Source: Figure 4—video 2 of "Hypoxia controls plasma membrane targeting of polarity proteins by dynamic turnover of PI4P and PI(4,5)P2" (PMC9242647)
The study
The authors image living Drosophila ovarian follicle epithelium ex vivo while changing the oxygen supply, and test how the lipids PI4P and PI(4,5)P2, and the kinases that make PI4P, relate to where polarity proteins sit in the cell. Lgl is a polarity protein with a positively charged (polybasic) motif that binds the negatively charged inner face of the plasma membrane.

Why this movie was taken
It tests Lgl::GFP (knock-in, green) in a mosaic epithelium. Cells marked by RFP (shown magenta) express PI4K-3KD, RNAi against all three PI4-kinases (PI4KIIIα, PI4KIIα and FWD); unmarked cells are wild-type controls in the same tissue. Left panel: both channels merged; right panel: Lgl::GFP alone. Confocal time-lapse in a gas-flushed chamber: hypoxia (0.5% O2), then reoxygenation with normal air. The printed clock (h:min:s) runs from 00:00:00 to 01:07:40; the time of the gas switch is not given here. The clock text is white in the first frame and light blue in the last; its meaning is not stated. No scale bar in the frames shown.

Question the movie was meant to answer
How does Lgl::GFP distribution behave over time during hypoxia and reoxygenation, and does it differ between PI4K-3KD and wild-type cells?

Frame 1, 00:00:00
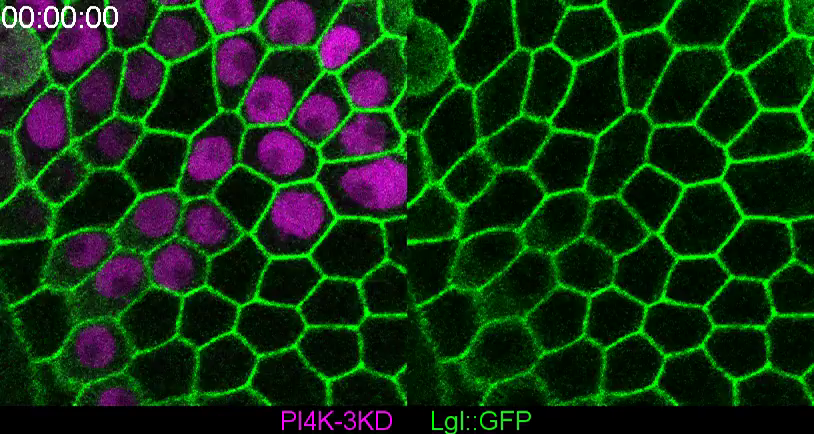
The follicle epithelium is a single sheet of polarized cells that wraps the fly's germline, and Lgl helps define the lateral membrane of each cell. Lgl is not a transmembrane protein. From other work, its polybasic motif holds it electrostatically to the negatively charged inner leaflet, where PI4P and PI(4,5)P2 supply much of the charge, while aPKC phosphorylation neutralizes that motif and keeps Lgl off the apical membrane. PI4-kinases consume ATP to make PI4P, the main precursor of PI(4,5)P2, so hypoxia should test how far Lgl's attachment depends on continual lipid synthesis. Cells depleted of all three kinases, marked by RFP in their nuclei, would be expected to lose Lgl sooner or regain it more slowly than their wild-type neighbours.

At the start, Lgl is bound to the membrane in both genotypes: Lgl::GFP outlines nearly every cell and the interiors are dark. Most knockdown cells therefore still have enough negative charge to hold Lgl, perhaps because the RNAi leaves residual kinase. A cluster of knockdown cells toward the lower left has fainter outlines and a cytosolic haze, possibly mild early detachment, although wild-type borders nearby also blur, so tissue curvature through the focal plane could contribute.

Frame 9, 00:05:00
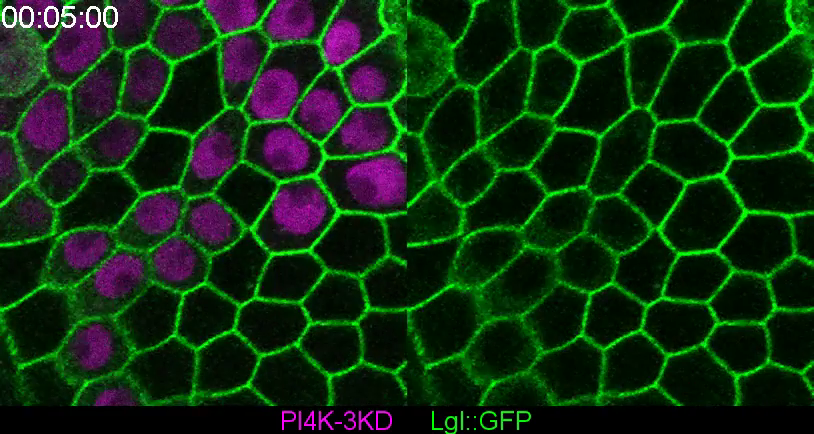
Lgl remains mostly bound to the plasma membrane in both genotypes through the first five minutes, with continuous Lgl::GFP outlines and mostly dark interiors. Left-hand and upper knockdown cells are nevertheless starting to slip: the contrast between their outlines and cytosol has fallen by about a quarter, while wild-type and right-hand knockdown cells have hardly changed. Hypoxia has therefore probably begun, and cells with less PI4-kinase show it first.

The marker points the same way. RFP is beginning to even out between nucleus and cytosol in many upper knockdown cells; bleaching would dim both compartments but not change their ratio. Import of a nuclear protein is driven by the RanGTP gradient [PMC1215477], so the leak could reflect falling cellular energy, although RFP marks only knockdown cells.

The knockdown cluster at lower left loses a little more outline contrast from its already weak start. Some wild-type borders beside it are now sharper as the tissue shifts through the focal plane, which makes curvature a less complete explanation. These cells may hold less PI4-kinase, or less charge, to begin with.

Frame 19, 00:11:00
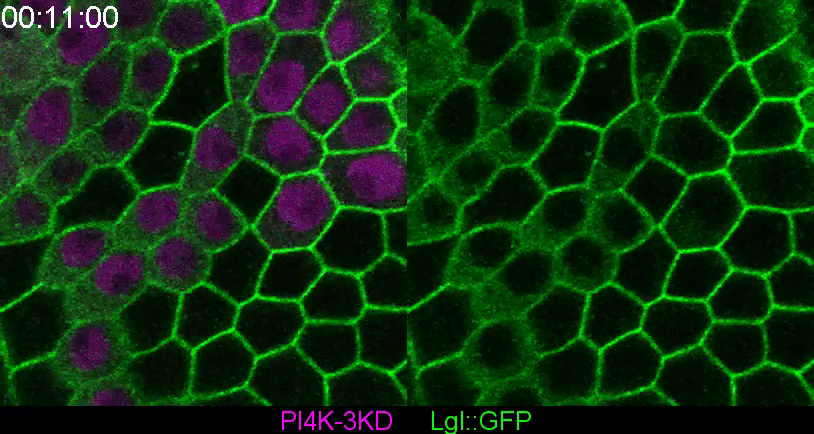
Lgl is now detaching from the plasma membrane in the PI4K-3KD cells while wild-type neighbours hold most of theirs. By 7 to 8 minutes Lgl::GFP outlines are clearly fading across the left and centre of the knockdown territory, and a cytosolic haze builds, leaving nuclei as dark holes. Wild-type cells sharing the same chamber keep crisp borders and dark interiors, which argues against bleaching or defocus. Probably, declining ATP slows the remaining phosphoinositide synthesis, so kinase-depleted cells are first to lose the charge that holds Lgl.

Nuclear RFP keeps leaking into the knockdown cytosol, so the nuclei dim; from here on, RFP brightness reports this redistribution as well as how much marker each cell made. The leak supports a falling energy supply.

Borders between two knockdown cells weaken most; those shared with wild-type cells stay stronger, as expected if the wild-type membrane still carries its own Lgl. Knockdown cells at upper right lag, with only slight haze, although they began with the brightest RFP, so marker level does not predict sensitivity. The lower-left cluster is among the most sensitive cells.

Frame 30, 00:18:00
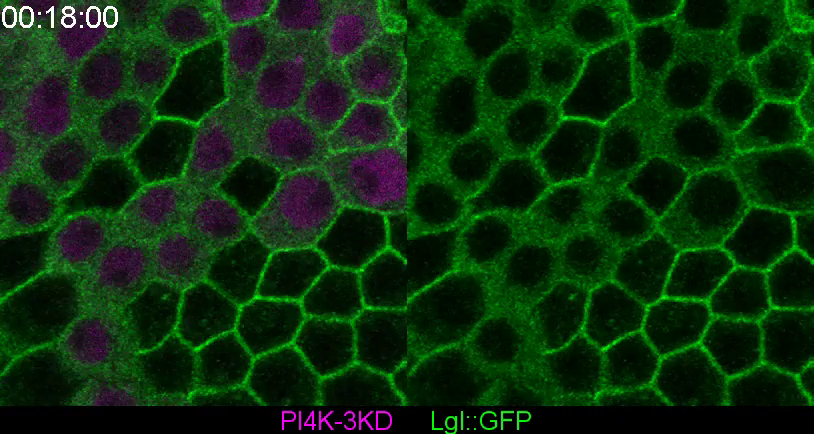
Lgl has now come off the membrane in most PI4K-3KD cells. The left and lower-left knockdown cells lose their remaining shared borders by about 13 to 15 minutes, and those in the upper centre follow between 13 and 18, as Lgl::GFP fills the cytosol around dark nuclei. Lgl is therefore being redistributed, not simply destroyed. The upper-right cells were delayed rather than resistant, and a few at the far right still keep outlines. Uneven kinase depletion or a local oxygen difference could explain that spread in timing.

RFP has meanwhile spread almost evenly through nucleus and cytosol in most knockdown cells, consistent with failing nuclear import as energy falls.

Isolated wild-type cells surrounded by knockdown cells keep clear outlines and dark interiors, so the early loss is largely cell-autonomous. Knockdown cells probably cannot replace PI4P and PI(4,5)P2 as ATP falls, while wild-type synthesis still keeps enough negative charge on the membrane. That reserve is already running down: by 18 minutes wild-type borders have lost about half of their original contrast and look dimmer and grainier, and some interiors, mainly at lower left, are faintly hazy.

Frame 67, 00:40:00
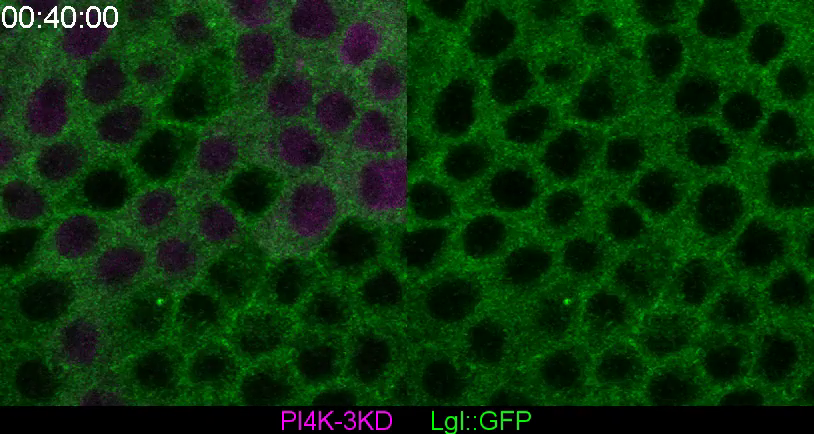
Wild-type cells now release Lgl too, so normal PI4-kinase levels delay detachment but do not prevent it. Most wild-type borders thin and turn grainy through about 29 minutes, break up between 33 and 36, and leave only traces at 40, while Lgl::GFP fills the cytosol around dark nuclei. Wild-type cells at lower left go first. Isolated wild-type cells within the knockdown territory keep partial outlines past 33 minutes, consistent with cell-autonomous protection. The last knockdown outlines, at far right, are gone by about 25 minutes.

Both genotypes thus reach the same state, with most knockdown cells arriving roughly 20 minutes earlier. Falling ATP probably limits even full kinase activity in the end, but which lipid loss frees Lgl is not shown here. In the same paper's movies of unmutated follicle cells, Lgl leaves while sensors for PI4P and for PI(4,5)P2 still outline the membrane. Lgl may therefore need more charge than those sensors do, or another ATP-dependent mechanism may release it first. Nothing has rebound yet, so recovery from hypoxia is not visible.

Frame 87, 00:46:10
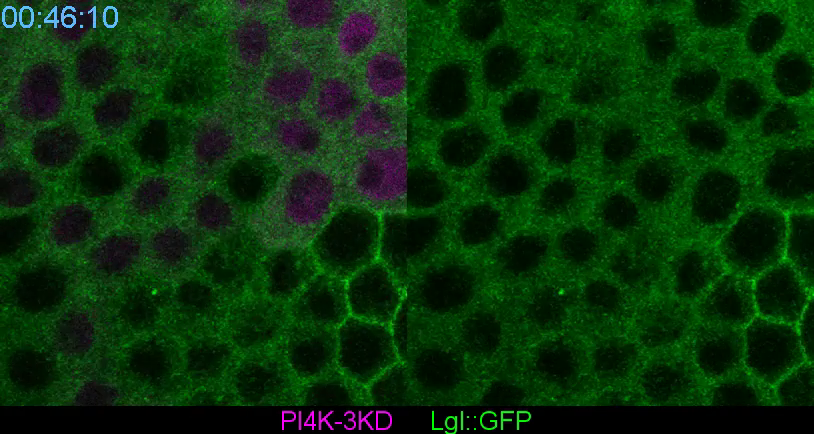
Wild-type cells have begun returning Lgl to the plasma membrane, abruptly. Their last outlines keep fading to about 44 minutes, and little changes until after 45:30. By 45:50 one or two cells at lower right have regained an outline, and by 46:10 a group there has sharp borders. Their interiors darken as the borders brighten, so existing Lgl is relocating, far too fast for new protein synthesis. The clock text changes at 45:00, when sampling also tightens from one minute to ten seconds; the same change precedes recovery in the paper's companion movies, so it probably marks reoxygenation. Returning ATP would let PI4-kinases rebuild PI4P and restore negative charge.

Knockdown cells directly beside the recovering group keep Lgl cytosolic, as expected if they rebuild PI4P more slowly. However, their RFP is also still spread through nucleus and cytosol, with only a hint of nuclear return at the far right, so their energy may not be back either. Wild-type cells farther left, and the isolated ones within the knockdown territory, have not recovered. Genotype therefore does not explain the whole pattern; uneven oxygen arrival or unequal ATP recovery may set where rebinding starts.

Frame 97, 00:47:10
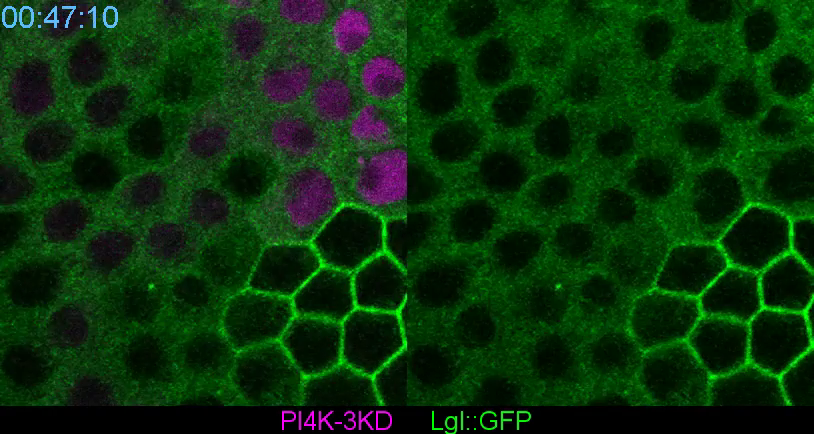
Wild-type cells are re-recruiting Lgl one after another, and recovery spreads leftward from the first group at lower right. Five or so outlined cells become about ten within a minute. Each newly recovering cell gains a faint outline while still hazy, then over roughly 30 to 40 seconds its border brightens and its cytosol empties. The cell at the leading edge is caught midway, and wild-type cells farther left remain cytosolic. Each cell probably crosses its own threshold of ATP and membrane charge, although signals passing between cells could also contribute.

The right-hand knockdown cells now gather RFP back into their nuclei, at the same time as the wild-type cells beside them recover Lgl, while their own Lgl stays cytosolic. If this return reflects restarted nuclear import, these cells have energy again and are held back by slow lipid synthesis rather than by lack of oxygen. Knockdown nuclei farther left have not refilled, which strengthens the idea that energy returns unevenly, from right to left.

Borders that knockdown cells share with recovered wild-type cells are thinner than those between two recovered wild-type cells, as expected if only the wild-type side has rebound Lgl. The isolated wild-type cells still lack clear outlines.

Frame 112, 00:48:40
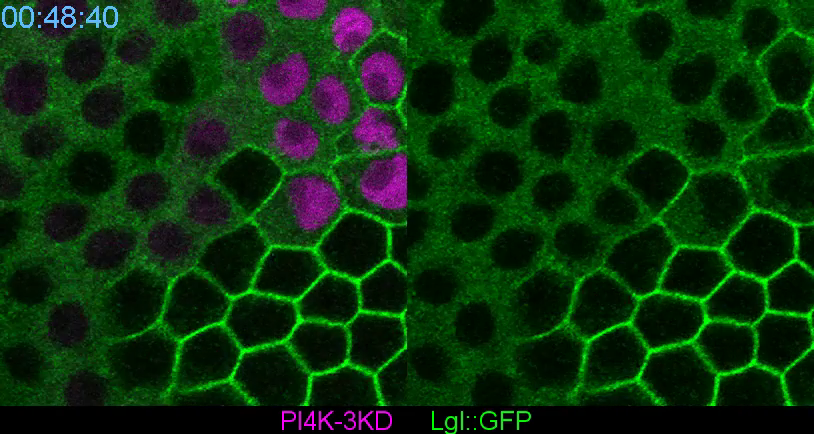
Recovery has now reached the knockdown cells, so PI4K-3KD delays Lgl rebinding without abolishing it. From about 48:00, faint Lgl::GFP outlines appear on knockdown cells at the right edge and on the one touching the first recovered wild-type group, roughly two minutes after that group and a minute or more after their own nuclei began refilling with RFP. By 48:40 these outlines are continuous in places, but thinner than wild-type borders, and cytosolic haze remains. Residual kinase probably rebuilds PI4P and negative charge slowly.

Wild-type recovery keeps spreading leftward. A wild-type cell at the edge of the knockdown territory, farther from the starting group than its knockdown neighbour, gains an outline and clears its cytosol more completely. This local comparison supports a cell-autonomous genotype effect. Position still matters: wild-type cells farther left stay cytosolic while right-hand knockdown cells recover. RFP is strongly nuclear only in the right-hand knockdown cells, which favours earlier return of energy there over weaker depletion as the main reason for their lead.

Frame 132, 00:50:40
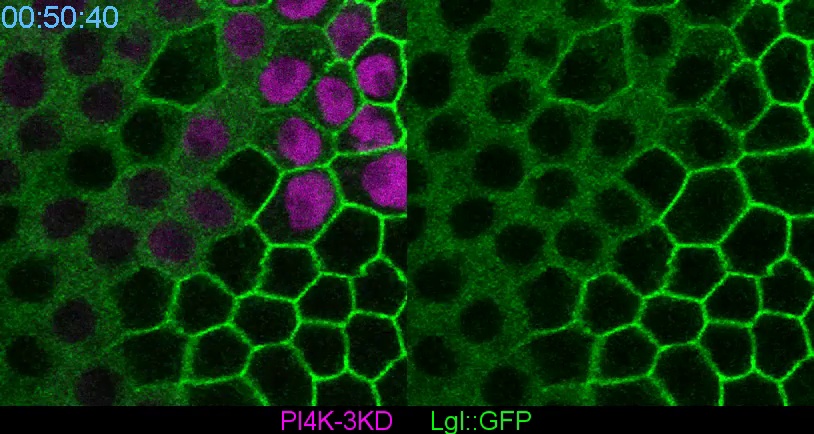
Knockdown cells at the right edge, and the one touching the first recovered wild-type group, have largely completed Lgl rebinding: their interiors are mostly clear by about 49:40 and their borders are now about as bright as wild-type ones. They took roughly 100 seconds from first faint outline, against 30 to 40 seconds in most of the first wild-type cells. That slower rise is what limited PI4P synthesis by residual kinase would produce, so knockdown seems to slow rebinding more than lower its endpoint.

The next knockdown cells inward begin faint outlines around 50:00 to 50:40, about two to three minutes after RFP returned to their nuclei, with some small Lgl puncta among them, possibly intracellular membranes that bind Lgl transiently. An isolated wild-type cell within the knockdown territory also starts near 50:00, yet by 50:40 has a complete outline while knockdown neighbours remain hazy, further supporting cell-autonomous control.

Leftward spread through the lower wild-type cells has reached the strip of knockdown cells at lower left, and those bordering it have outlines except on that side. Left-hand cells of both genotypes beyond it stay cytosolic, so position still matters.

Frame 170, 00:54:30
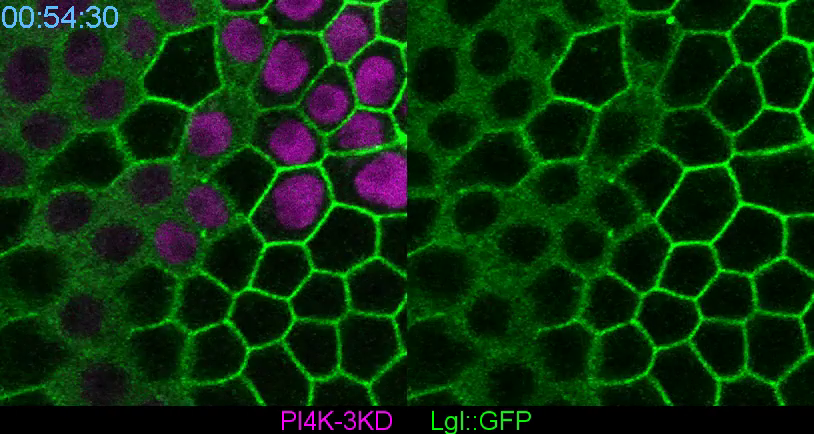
Lgl rebinding now follows the mosaic more closely. The isolated wild-type cells inside the knockdown territory recover in turn: the large upper one sharpens by about 52:00, the one below it gains its outline gradually between about 51:00 and 54:30 as its cytosol clears, and a third farther left is partly outlined. Wild-type cells at the left edge are also regaining border segments. Knockdown cells between them stay cytosolic, including some nearer the first recovered group, which is strong evidence that PI4-kinase acts cell-autonomously in rebinding.

Some of these lagging knockdown cells already have RFP back in their nuclei. The one between the isolated wild-type cells refilled its nucleus by about 50:00, yet its Lgl remains largely cytosolic more than four minutes later. Energy for nuclear import, if that is what RFP reports, has therefore returned well before Lgl binding, so slow PI4P recovery is the likelier brake.

The upper-right knockdown cells complete thinner outlines by about 52:30 and lose their puncta. Small puncta now dot the borders of the still-hazy inner knockdown cells, perhaps early sites of Lgl recruitment. The left-edge wild-type cells are still late, and the RFP of knockdown cells near them is still only weakly nuclear, so late return of energy also contributes.

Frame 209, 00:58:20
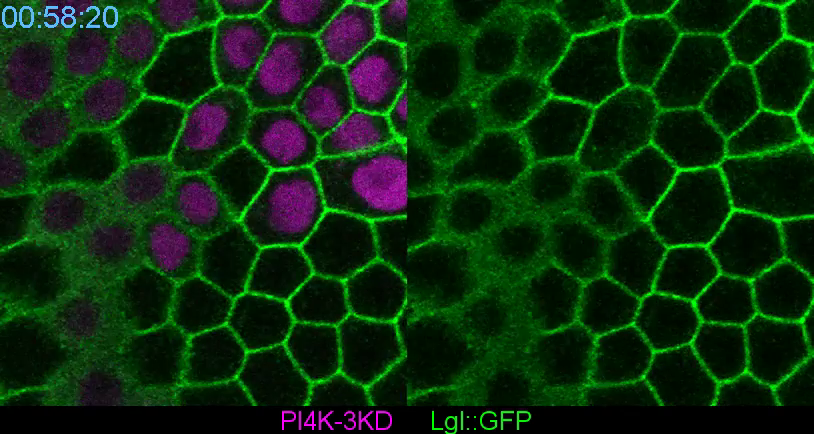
Lgl rebinding now advances into the inner PI4K-3KD cells, again from right to left. The knockdown cell between the isolated wild-type cells gains a faint outline around 55:10 to 55:40, sharpens through 57:00, and has a continuous border with a mostly cleared cytosol by 58:20. Its upper neighbour, which started earlier, clears over the same period. Their cytosol takes about three minutes to empty, against one half to two and a half minutes in knockdown cells at the right. An isolated wild-type cell beside them was also slow, so low residual kinase need not be the whole cause; slower return of ATP probably contributes.

The next pair, lower and to the left, gains thin outlines but keeps some haze, although RFP is by now strongly nuclear in both. Their border puncta fade as outlines form, consistent with transient sites of Lgl binding, though whether they feed the membrane is unknown.

The leftmost isolated wild-type cell is now more completely outlined, while knockdown cells around it remain hazy. The slowest knockdown cells, at left, still have much of their RFP in the cytosol, so their dim nuclei suggest late return of energy rather than weaker expression of the knockdown.

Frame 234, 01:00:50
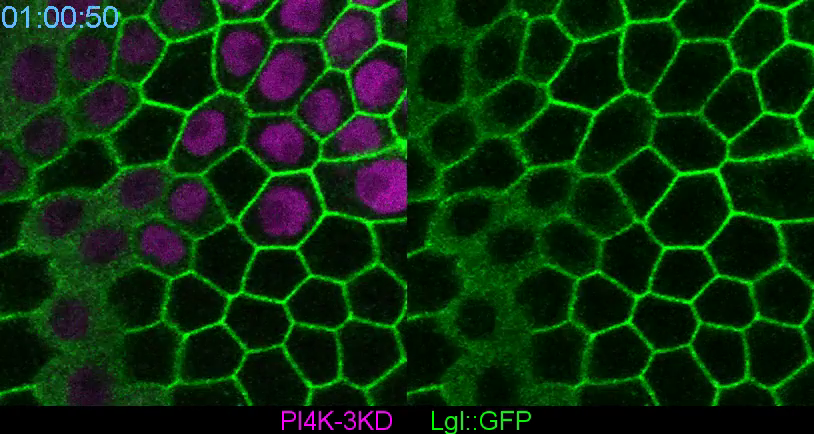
PI4K-3KD cells at upper left are now rebinding Lgl, so recovery keeps moving through the knockdown territory. The one beside the large isolated wild-type cell has a nearly continuous outline and a cleared cytosol by 01:00:50; its neighbours below and to the left gain outlines but keep some haze. The pair noted last time, lower and to the left, also sharpens gradually. Residual kinase is probably rebuilding PI4P slowly in each cell. The leftmost isolated wild-type cell completes its outline from about 59:30 to 01:00:30.

The knockdown cells at lower left keep Lgl cytosolic, some 15 minutes after probable reoxygenation, while wild-type cells on both sides have dark interiors. RFP is only now becoming concentrated in their nuclei, which were brightly marked at the start, so they seem to be the last to regain energy. The wild-type cells hold bright Lgl where they touch each other but only a faint, broad ridge of Lgl where they face these hazy cells. Haze or sloping borders may hide a thin line there, or stable binding may depend partly on the neighbour. Isolated wild-type cells formed clear lines against knockdown cells that were still hazy, so such dependence is not general.

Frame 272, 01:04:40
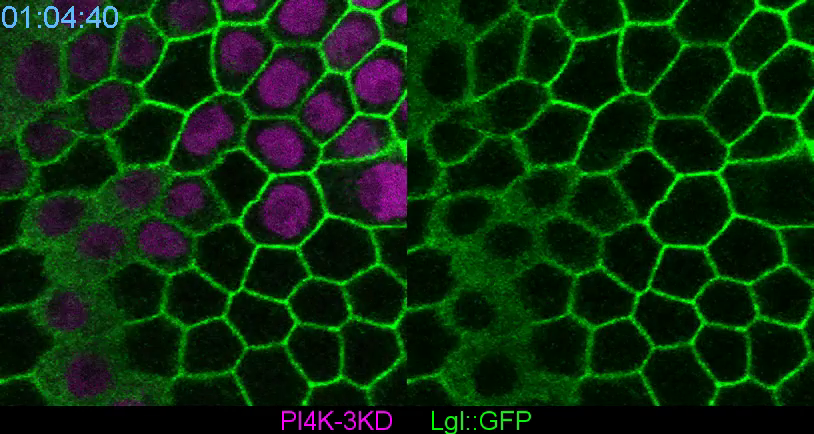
Lgl rebinding continues only in the upper-left PI4K-3KD cells, while the lower-left ones stay blocked. The upper cells between the large isolated wild-type cell and the left edge sharpen their outlines, and a neighbour below them, hazy at 01:00:50, gains a thin border by about 01:04:00, although the corner cells remain hazy. These gains take minutes, consistent with slow PI4P resynthesis by residual kinase.

The pair toward the centre barely advances, keeping thin outlines and cytosolic haze despite strongly nuclear RFP, so recovery may be partial there for now. The knockdown cells at lower left still hold Lgl in the cytosol nearly 20 minutes after probable reoxygenation, even though RFP keeps accumulating in their nuclei. Some energy has therefore probably returned without rebinding Lgl. This region was also among the first to lose Lgl and began with weak outlines, so strong depletion now looks likelier than poor energy supply alone.

Wild-type cells facing them still show only a faint, broad Lgl ridge on that side despite dark interiors. Those borders were already blurred at the start, which favours sloping membranes and haze, though neighbour-dependent binding remains possible.

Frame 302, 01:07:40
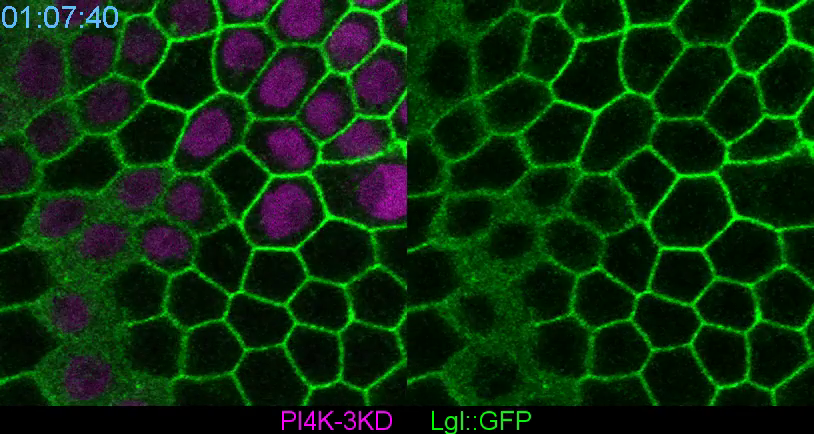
Lgl rebinding has nearly reached a plateau, and only the left-hand PI4K-3KD cells are still changing. The upper-left knockdown cell that had just gained a thin border now has a fuller outline and a darker interior, while the corner cells stay hazy. Recovered cells of both genotypes hold steady, so their membranes probably again keep enough negative charge to retain Lgl.

The central pair keeps thin outlines and some haze. The lower-left knockdown cells remain largely cytosolic about 22 minutes after probable reoxygenation, although RFP is clearly concentrated in their nuclei again. The wild-type sides facing them keep only a faint, broad Lgl ridge. The movie ends before showing whether these cells are very slow or unable to recover.

Overall, PI4K-3KD cells lost Lgl earlier and usually regained it later than comparable wild-type neighbours, supporting a cell-autonomous need for PI4-kinase. In most recovering knockdown cells RFP returned to the nucleus minutes before Lgl returned to the membrane, so delayed energy alone does not explain their lag. Uneven depletion and uneven return of oxygen or ATP probably explain the wide spread, but without lipid or ATP readouts PI4P recovery remains inferred.

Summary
Lgl is a peripheral protein whose polybasic motif binds the negatively charged inner face of the plasma membrane. PI4-kinases use ATP to make PI4P, the main precursor of PI(4,5)P2, so Lgl's attachment probably depends on continual lipid synthesis.

At 00:00:00 both genotypes held Lgl::GFP at the membrane, although some lower-left PI4K-3KD cells already had weaker outlines and haze. Left-hand knockdown cells weakened from about 5 minutes and released Lgl visibly from 7 to 8; most knockdown cells had lost it by 18 and all by about 25. Wild-type cells followed gradually, at about half their original contrast by 18 minutes and with few traces of outline left at 40. The clock text changes at 45:00, probably marking reoxygenation. Wild-type cells at lower right regained outlines from 45:50, and right-hand knockdown cells from about 48:00. Recovery then spread leftward, reaching the inner knockdown cells by about 58:20 and the upper-left ones between 57 and 67 minutes. At 01:07:40 the lower-left knockdown cells were still largely cytosolic.

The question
The movie answers the localization question clearly: Lgl leaves the membrane reversibly in both genotypes, and PI4K-3KD cells lose it earlier and usually regain it later. At 00:18:00 isolated wild-type cells keep outlines among knockdown neighbours that have lost theirs. At 00:48:40 the first recovered wild-type group is sharply outlined while adjacent knockdown cells are only starting, and at 00:54:30 wild-type cells within the clone are ahead of several knockdown neighbours.

The exact delay is only partly answered, because position also matters: right-hand knockdown cells recover before left-hand wild-type cells. The gas switch is not stated, and neither lipids nor ATP are imaged, so the mechanism remains inferred. In the paper's movies of unmutated cells, Lgl leaves before the PI4P and PI(4,5)P2 sensors and returns after them, so complete loss of these lipids is not needed to release Lgl.

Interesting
1. RFP leaves the knockdown nuclei for the cytosol during hypoxia and returns afterwards, from right to left. Bleaching cannot explain a changed and restored nucleus-to-cytosol ratio, and other mosaic movies of the paper show the same. Nuclear import depends on the RanGTP gradient [PMC1215477], so RFP may track energy. It returns about 1 to 2 minutes before Lgl at the right and up to about 8 minutes before it farther left, suggesting that slow lipid synthesis, not only late ATP, delays these cells. Confidence: high for the movement, moderate for the cause. Test: image nuclear RFP and an ATP sensor in wild-type cells beside knockdown cells.

2. Among knockdown cells, those that lost Lgl late tended to recover early, and each wild-type cell rebinds faster than it released. Local oxygen supply plus a charge threshold could explain this. Confidence: moderate. Test: map oxygen, ATP and PI4P in an unmosaic epithelium, then reverse the flow direction.

3. Wild-type cells facing the lower-left knockdown cells regain only a faint, broad Lgl ridge there. Those borders were blurred from the start, so haze and sloping borders are likely, but rebinding might depend partly on the neighbour. Confidence: low. Test: image z-stacks with a membrane marker and Lgl::GFP in wild-type cells only.

